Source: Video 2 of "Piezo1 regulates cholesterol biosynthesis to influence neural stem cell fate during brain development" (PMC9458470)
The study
The authors compare mouse embryos with and without Piezo1, which encodes a mechanically activated ion channel, and culture neural stem cells isolated from their brains at embryonic day 10.5 to test what the channel does in brain development.

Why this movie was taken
It is part of the live-cell comparison of cultured neural stem cells of two genotypes, wild type (WT, left) and constitutive Piezo1 knockout (KO, right). Cells from dissociated neurospheres were seeded on laminin in 96-well plates in proliferation medium and left 18–22 h before imaging. Top row: nuclei labelled with the live DNA dye siR-DNA (red). Bottom row: phase contrast of the cells overlaid with the same nuclear stain. Images were taken with a 10× objective in an IncuCyte S3 every 2 h for 60 h; the elapsed hours are printed at the top left. Playback is 3 time points per second. Scale bar 200 µm.

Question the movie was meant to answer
How does the number of cells change over 60 h in each genotype, and is there any difference between the two?

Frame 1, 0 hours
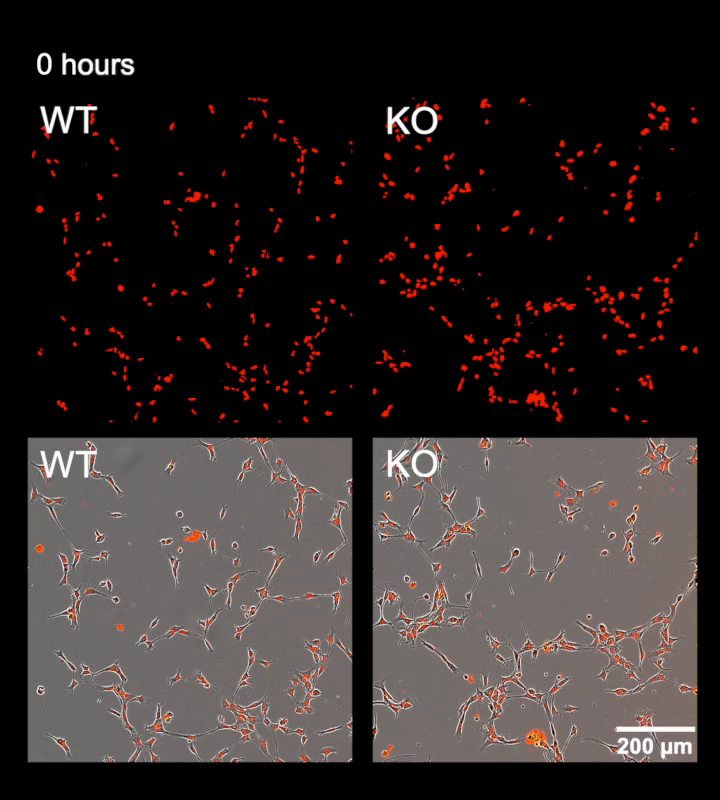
These are neural stem cells from the embryonic day 10.5 mouse brain, progenitors that normally divide to enlarge the pool from which neurons and glia arise. On laminin they grip through integrins, spread and pull on the substrate with actomyosin. PIEZO1 is a cation channel opened by membrane tension; in other work on neural stem cells, such traction forces trigger PIEZO1-mediated calcium influx, which can influence cell fate. Knocking it out asks whether progenitors need this channel to expand their numbers. siR-DNA marks each nucleus, so nuclear number reports the net result of division, death and cells entering or leaving the field.

Both genotypes have already attached and spread during the 18–22 h after seeding: most cells are spindle-shaped or branched, with thin processes joining them into chains and loose networks around large areas of bare laminin. The KO cells therefore do not need PIEZO1 to adhere or extend processes. A few rounded, strongly stained cells and clumps, including a large one in the KO, are probably dying cells or undissociated neurosphere remnants. The KO field appears to start with somewhat more nuclei, in denser clusters, so growth must be judged relative to each starting count. This single time point says nothing yet about proliferation.

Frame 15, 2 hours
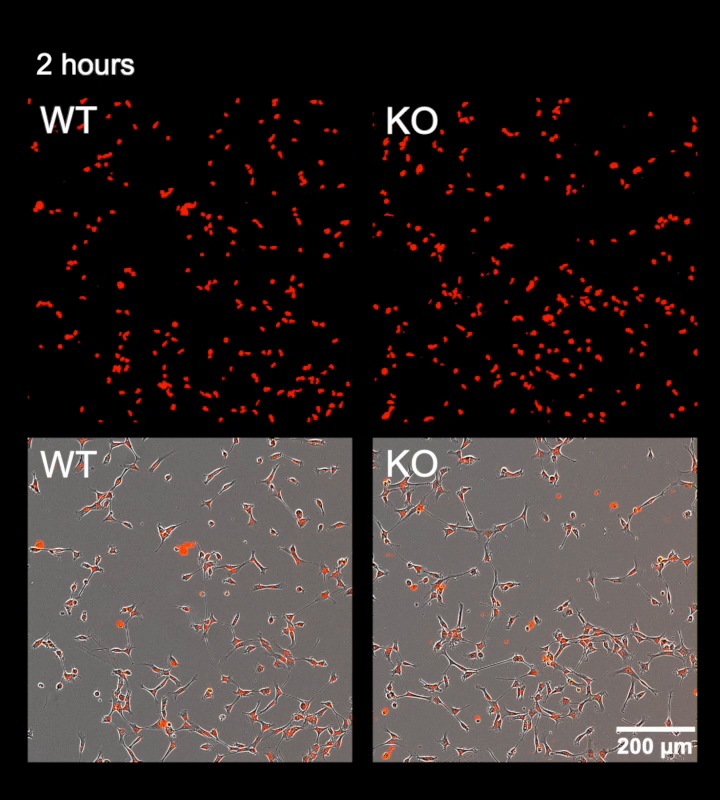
Progenitors of both genotypes are crawling and remodelling their contacts rather than sitting in a fixed network. Within 2 h the chains seen at the start have largely broken up or re-formed elsewhere, and nuclei are more evenly scattered, especially in the lower half of the KO field. Such motility probably relies on cycles of integrin adhesion, actin protrusion and myosin contraction; PIEZO1 is evidently not essential for it. Cells moved too far between time points to follow individually, so speeds cannot be compared.

Several strongly stained round bodies in the WT stay within about 10 µm of their places while their neighbours move, supporting the idea that they are dead or dying. The big KO clump is gone from its site; it may have dispersed, moved or detached.

Nuclei rise by roughly 9% in each genotype, so neither gains on the other. Cells crossing the field edge or separating from clusters could supply much of this. Some small rounded cells could be in mitosis, though shape alone cannot show it.

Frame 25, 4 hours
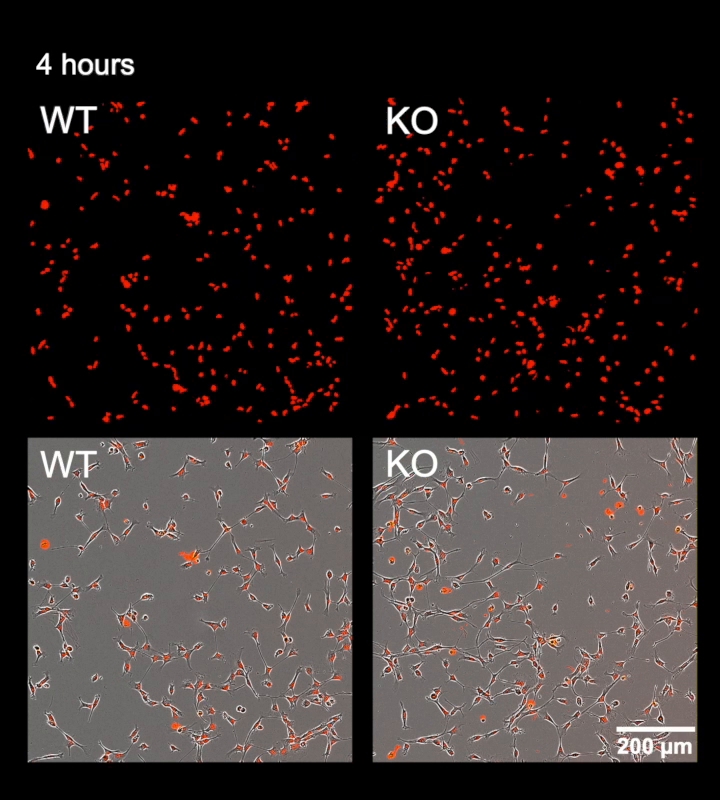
Progenitors of both genotypes keep rearranging, and any growth is still too small to separate from migration. The KO cells redistribute most: the dense band seen at 2 h loosens, and the sparse side opposite fills with spindle-shaped cells linked by long processes. Crawling and process extension and retraction probably drive this, with some cells entering from outside the field, so local crowding is not evidence of local division.

KO nuclei rise by about 17% and WT nuclei by about 7%. In other work, cultured mouse spinal cord progenitors averaged cycles of about 15–27 h [PMC6078350], which would add only about 5–10% in 2 h. Division could explain the WT rise, but the KO rise is probably too fast without cells crawling in or separating from clusters. A few close pairs of small rounded cells, clearest in WT, may be new daughters, but could be chance neighbours.

The strongly stained WT clump and round bodies persist almost in place, still consistent with dead or dying cells; a few similar bodies persist in KO.

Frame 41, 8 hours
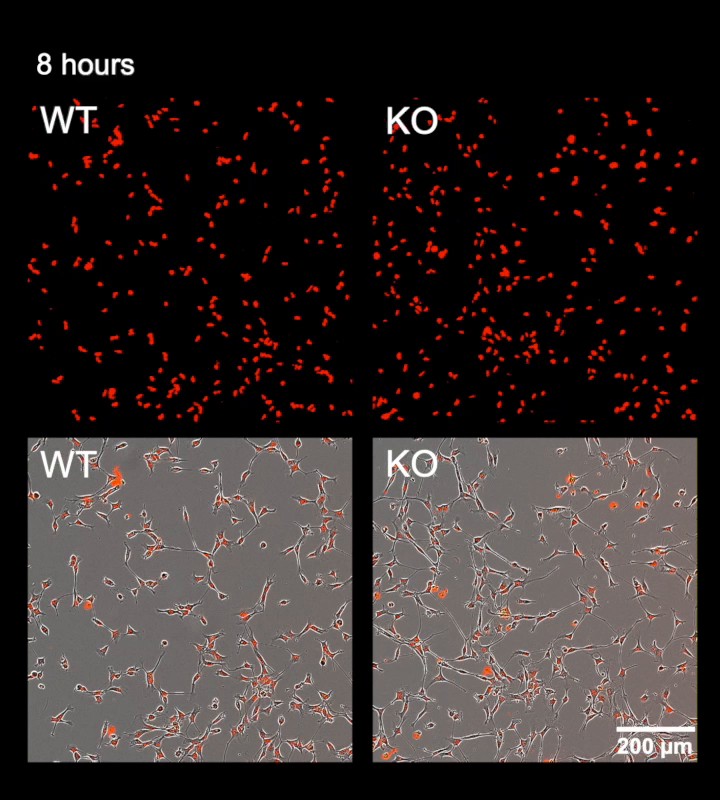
Progenitors of both genotypes spend these 4 h reshuffling more than visibly multiplying. WT cells break and remake chains around bare laminin and stay densest in the lower part of the field. KO cells spread more evenly by 6 h, then by 8 h many line up in long, straight chains, with a loose nuclear group below. Such alignment probably reflects cells crawling along and pulling on one another's processes. It forms without PIEZO1, though one field cannot show whether KO cells favour it.

Nuclei rise by about 8% in WT and 3% in KO. A 15–27 h cycle would add about 11–20% in 4 h if every cell divided and none were lost, so some cells may not be cycling, or death and emigration may offset births.

WT's strongly stained bodies no longer stay put. The large clump shifts about 80 µm by 6 h, and by 8 h it and two smaller bodies appear to have moved roughly 80–210 µm the same way but by different distances, while single stained KO bodies stay within about 20 µm of their places. The WT bodies are probably loosely attached dying cells being dragged or drifting.

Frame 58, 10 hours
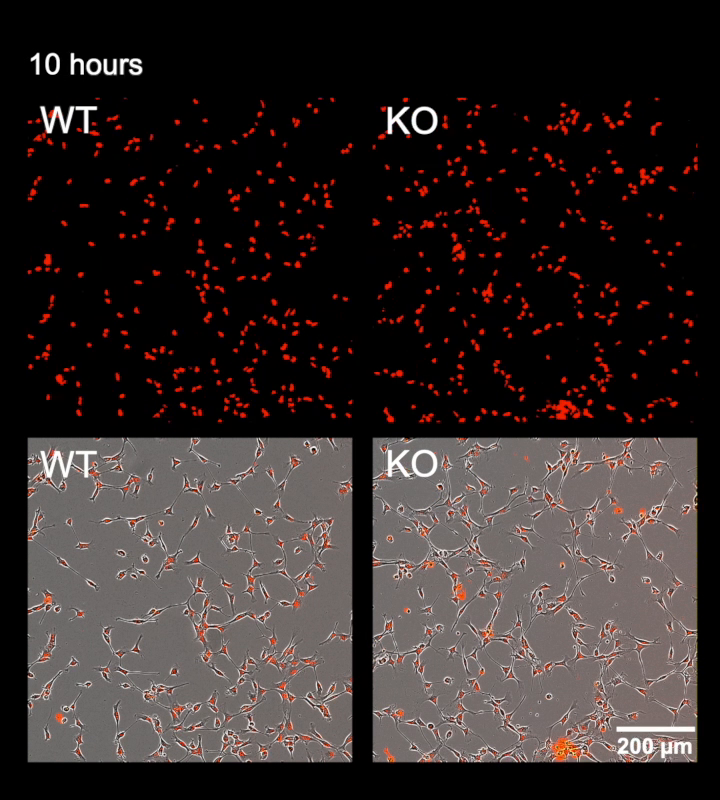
Progenitors of both genotypes dismantle their chains and build new ones within 2 h. The long, straight KO chains of 8 h have given way to a branched mesh whose cells arc around patches of bare laminin, so that alignment was transient rather than a stable KO trait. WT cells also regroup, still densest toward the lower part of the field. Such meshes probably form as contractile cells pull on shared processes while others let go and crawl. Several single stained bodies in KO keep their places to within about 20 µm, so the KO pattern changes because the live cells move, not because the imaged field has shifted.

A large, strongly stained KO clump now sits at the lower edge, partly cut off by it, where none was visible at 8 h. Division could not produce so many nuclei in 2 h; it is probably a drifting aggregate of dying cells or a neurosphere remnant. The big WT clump has left its site, again suggesting weak attachment.

Nuclei are about 8% more numerous in both genotypes. Part of the KO rise is the arriving clump, so this does not yet establish proliferation or a difference.

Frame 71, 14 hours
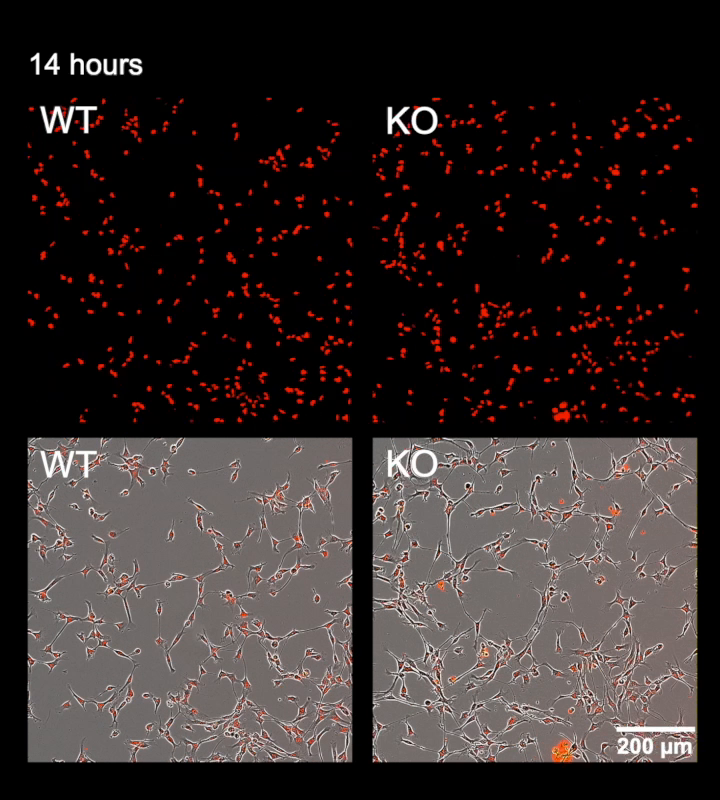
Progenitors of both genotypes keep gathering into interconnected strands, while growth remains modest. KO cells leave the middle of their field largely bare and collect around it: by 14 h, long chains border the gap and many elongated cells lie side by side below it. WT cells form small clusters in the upper field and a dense mesh toward the lower right. Cells holding onto neighbours while pulling and crawling probably open these gaps, so local crowding need not mean local division.

The large KO clump stays within about 45 µm of its place, which weakens my earlier idea that it was drifting. It lies wholly in view only at 12 h and is cut by the field edge at 10 and 14 h, so its smaller outline at 14 h does not show that it is contracting or shedding cells. The strongly stained WT bodies are mostly gone, probably detached or carried away.

Nuclei rise by about 10% in WT and 7% in KO, which still has the larger number. The difference is too small to separate division from edge traffic or to show a genotype effect.

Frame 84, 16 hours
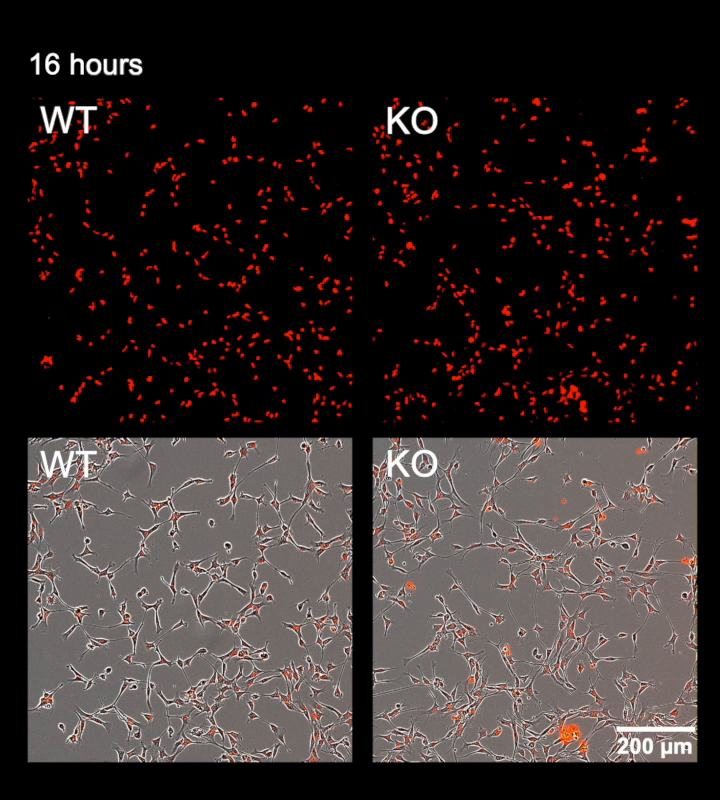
Progenitors of both genotypes are recolonising laminin they had left bare, so the gaps come and go. In KO, a strand of elongated cells now crosses the upper part of the former central gap, and another runs down toward the dense lower region. WT cells spread from their clusters into a more even mesh. Crawling, with repeated making and breaking of contacts, can account for this within 2 h, again without needing PIEZO1.

The large KO clump shifts about 65 µm inward, back into full view, and shows separate nuclei at its margin, with spread cells crowding around it. It probably contains some living cells that are leaving or pulling on it, although neighbours merely passing could look the same. Another strongly stained group appears at the KO field edge, probably carried in.

Nuclei rise by about 9% in WT and 6% in KO. This fits slow net proliferation, but immigration and the clump's return to view could contribute, and no genotype difference is clear.

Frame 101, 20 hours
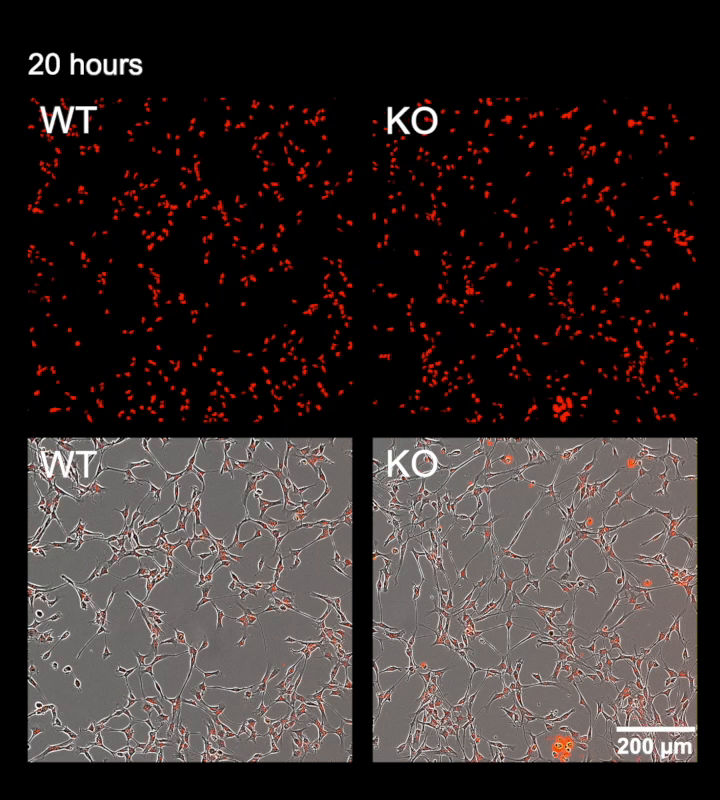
Progenitors of both genotypes again rebuild their networks, and their numbers now climb enough to suggest net proliferation. KO cells spread into the middle by 18 h, and by 20 h long, thin processes span the field, with dense groups on both sides of the lower region and most of the laminin bare at 14 h occupied. WT cells gather into a thick mesh arching across the upper half, leaving new gaps below it. Pulling along shared processes combined with crawling probably drives both patterns.

In WT, a loose group of rounded, isolated cells appears beside one gap. Their nuclear signal is weak, unlike the strongly stained bodies seen earlier; they may be detaching or stressed, and mitotic rounding is possible but unproven.

The KO clump stays compact at the lower edge while the cells crowding it at 16 h largely clear away, so it is not steadily dispersing.

Nuclei rise by about 25% in WT and 11–12% in KO, and WT has nearly caught up. The WT rise slightly exceeds the 11–20% that a 15–27 h cycle would add in 4 h, so division is probable but immigration probably helps. This is a first hint of faster net gain in WT, not yet a proven genotype difference.

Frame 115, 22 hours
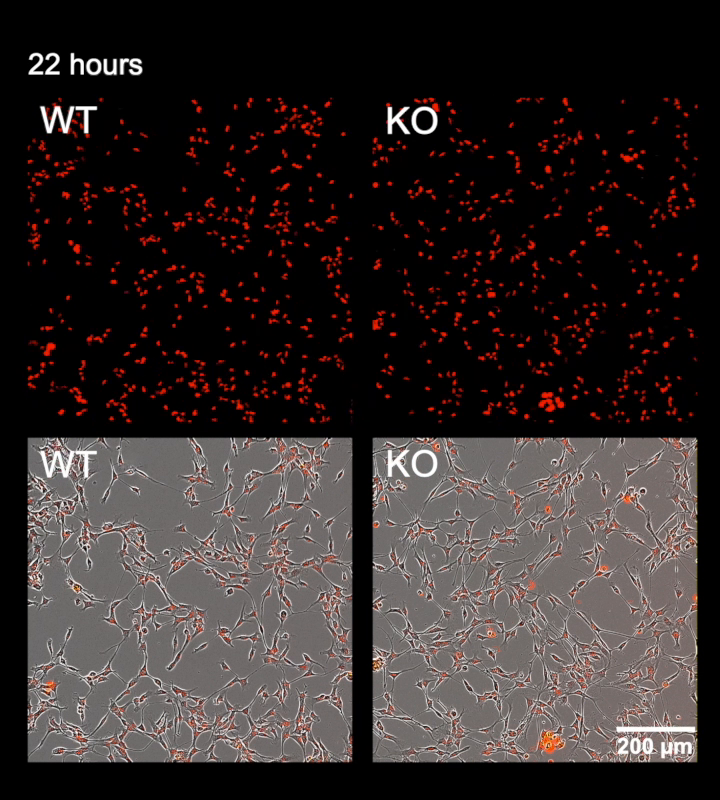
Progenitors of both genotypes redistribute again within 2 h, KO cells toward an even cover and WT cells into new groups. The dense KO groups flanking the lower region thin out, and branched cells fill the middle in a finer mesh, probably by crawling from crowded areas into open laminin. The WT arch breaks up, leaving a gap near the top while cells gather along the upper left edge, in the upper right and across the middle.

WT's rounded, weakly stained cells are gone from beside the gap, where a few spindle-shaped cells and a small, strongly stained clump now lie. The rounded cells may have re-spread, perhaps after mitosis, or detached; the interval is too long to tell.

The KO clump shifts about 40 µm, still a cohesive aggregate.

Nuclei rise by about 12% in WT and 4–8% in KO, so WT, which started behind, now equals KO at roughly 410 nuclei each. Growth probably contributes in both, but the cells now crowding WT's edge suggest immigration too, so this is not yet a genotype difference.

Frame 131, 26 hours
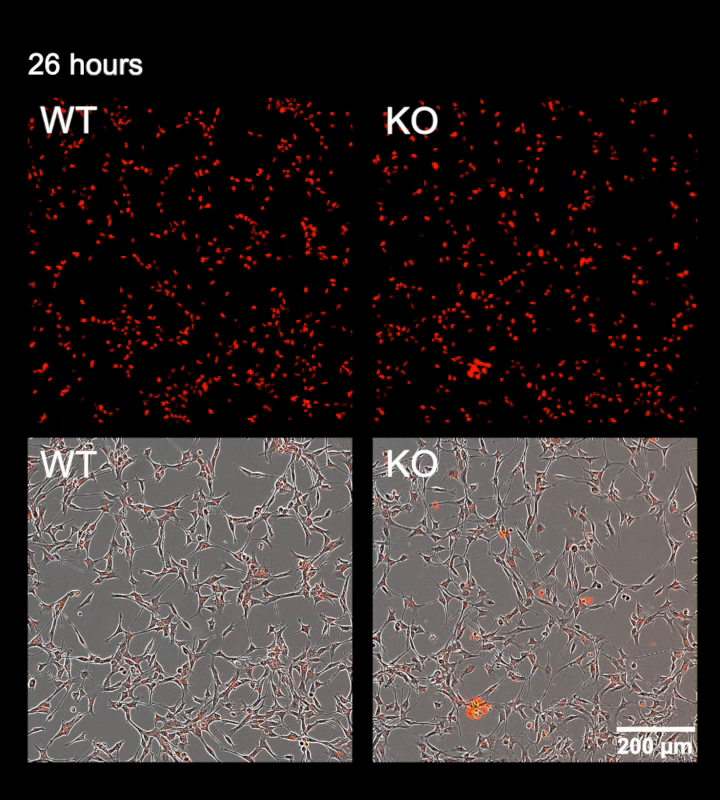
Progenitors of both genotypes keep crawling and exchanging neighbours, but the results diverge locally. WT cells reoccupy the bare laminin near the top and along the lower left, and by 26 h join into a fairly continuous mesh, densest toward the lower right. KO cells give up the even cover of 22 h: rounded gaps bordered by long chains open in the upper right, while branched cells pack the lower part. These chains probably form as contractile cells keep hold of neighbours while others leave.

The KO clump travels about 130–150 µm in each 2 h, and a few smaller stained bodies shift roughly with it from 24 to 26 h while others do not. The live nuclei show no clear shift of that kind, so weakly attached bodies drifting or being dragged explain this better than a displaced field. WT's strongly stained clumps are gone, consistent with detachment.

WT nuclei rise by about 14% and KO nuclei by only 2–5%, so WT moves ahead for the first time. Division at a 15–27 h cycle could supply the WT rise; KO may be dividing less, losing more cells or exporting them across the field edge.

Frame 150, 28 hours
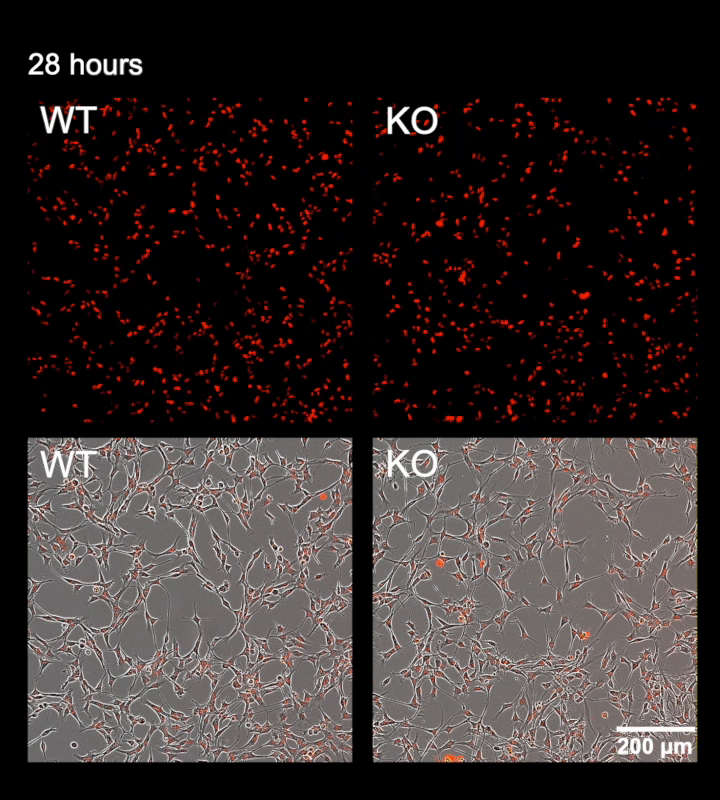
Progenitors of both genotypes rebuild their meshes again, and the WT field now looks clearly fuller than at the start. WT cells crowd the upper left and the lower right, while a new gap opens between them, bordered by long chains and holding one isolated, branched cell. The chains probably form as contractile cells keep hold of one another while others crawl away. Small rounded cells, some in pairs or short rows, sit on the WT strands toward the right; some could be mitotic or newly divided, but their nuclei do not prove it.

KO cells thin out in the middle, leaving several rounded gaps, and pack into strands across the lower field. The large KO clump moves about 150 µm and is now cut off by the lower edge, so some KO nuclei are leaving view. Smaller stained bodies move in differing directions, and the live nuclei share no common shift, which favours drift of loose bodies over a displaced field.

Nuclei rise by about 12% in WT and 2–3% in KO, leaving WT roughly 20% ahead. That gap hints at slower KO net growth. The WT rise is a little above what a 15–27 h cycle would add in 2 h, so immigration may contribute.

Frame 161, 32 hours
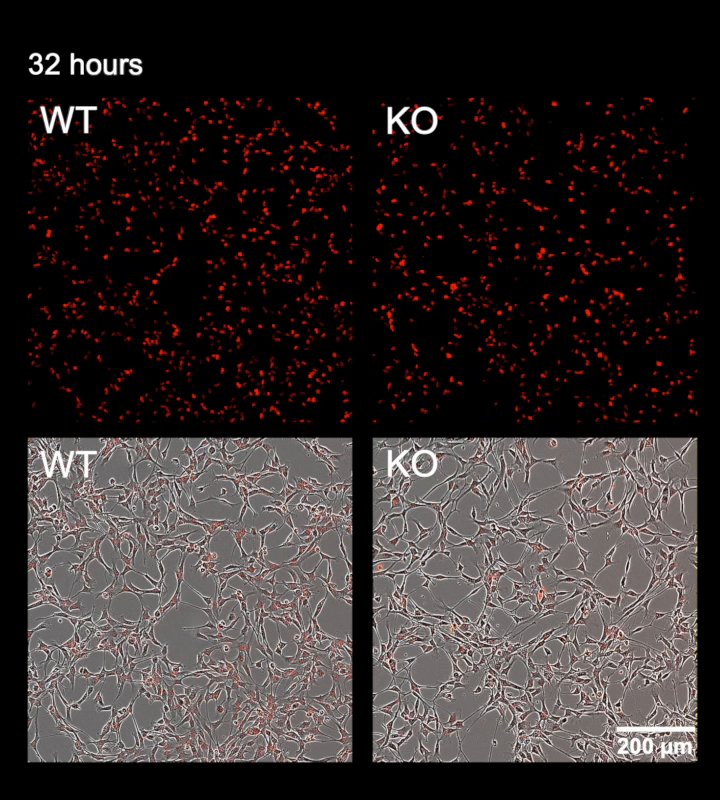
WT progenitors have gone from coarse clusters to a finer, fuller mesh, and net proliferation is now the likeliest background cause, with crawling setting the pattern. At 30 h WT cells crowd the right side and lower edge. By 32 h they also fill the upper left, leaving smaller gaps and one larger bare patch near the centre. WT nuclei rise by about 15–20% in 4 h, and because crowding on one side no longer leaves the other side sparse, growth explains this better than reshuffling alone, although immigration remains possible.

KO cells also reclaim laminin, bridging the middle with long chains and packing the lower half with spindle-shaped cells. The phase image looks clearly fuller, yet KO nuclei rise only about 7–10%, so their net gain still lags. KO cells can therefore cover ground by spreading and redistributing without multiplying as fast. Nuclei are now fainter in both genotypes, so some may be missed in each.

The large KO clump has left view. Two smaller stained KO bodies shift about 100 µm together by 30 h while a third moves about 50 µm another way, so loose bodies are probably drifting or being dragged.

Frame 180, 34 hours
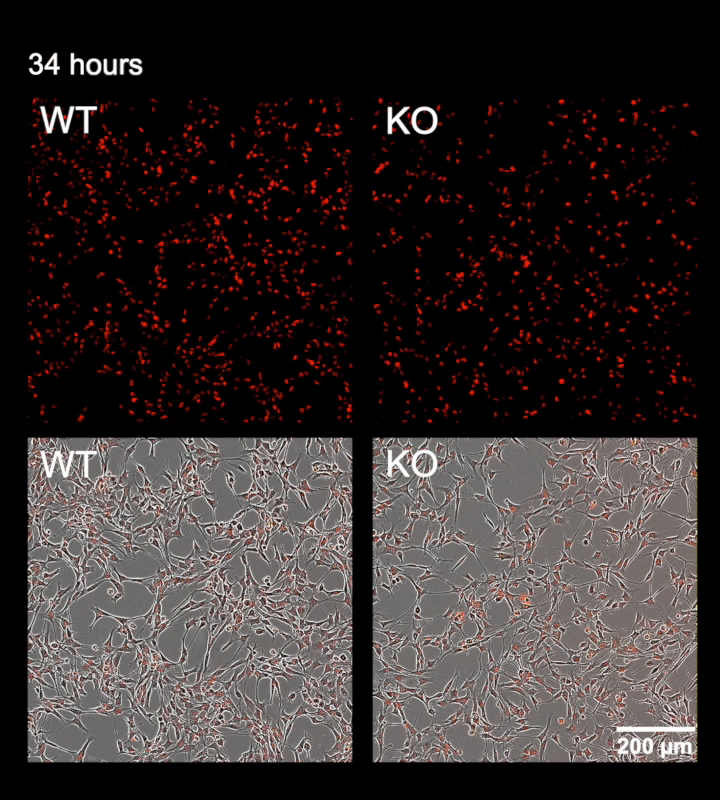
Progenitors of both genotypes reshape their networks again while WT keeps gaining cells. WT cells abandon the even mesh of 32 h: they crowd the upper left and pack into a broad band through the middle, where long parallel processes now span much of the former central gap, while new gaps open beside it and at the lower left. KO cells fill the bare laminin at the bottom of their field, but a rounded gap opens near the top. Crawling along shared processes probably drives both shifts, and the reopened gaps show that a fuller culture has not locked cells in place.

Nuclei rise by about 6–8% in WT, within what a 15–27 h cycle could add in 2 h, and by no more than about 4% in KO. WT now outnumbers KO by roughly a third or more although KO started ahead. That reversal shows greater net gain in WT. It cannot separate faster division from less death or more immigration, and the large KO clump's departure took some nuclei out of view.

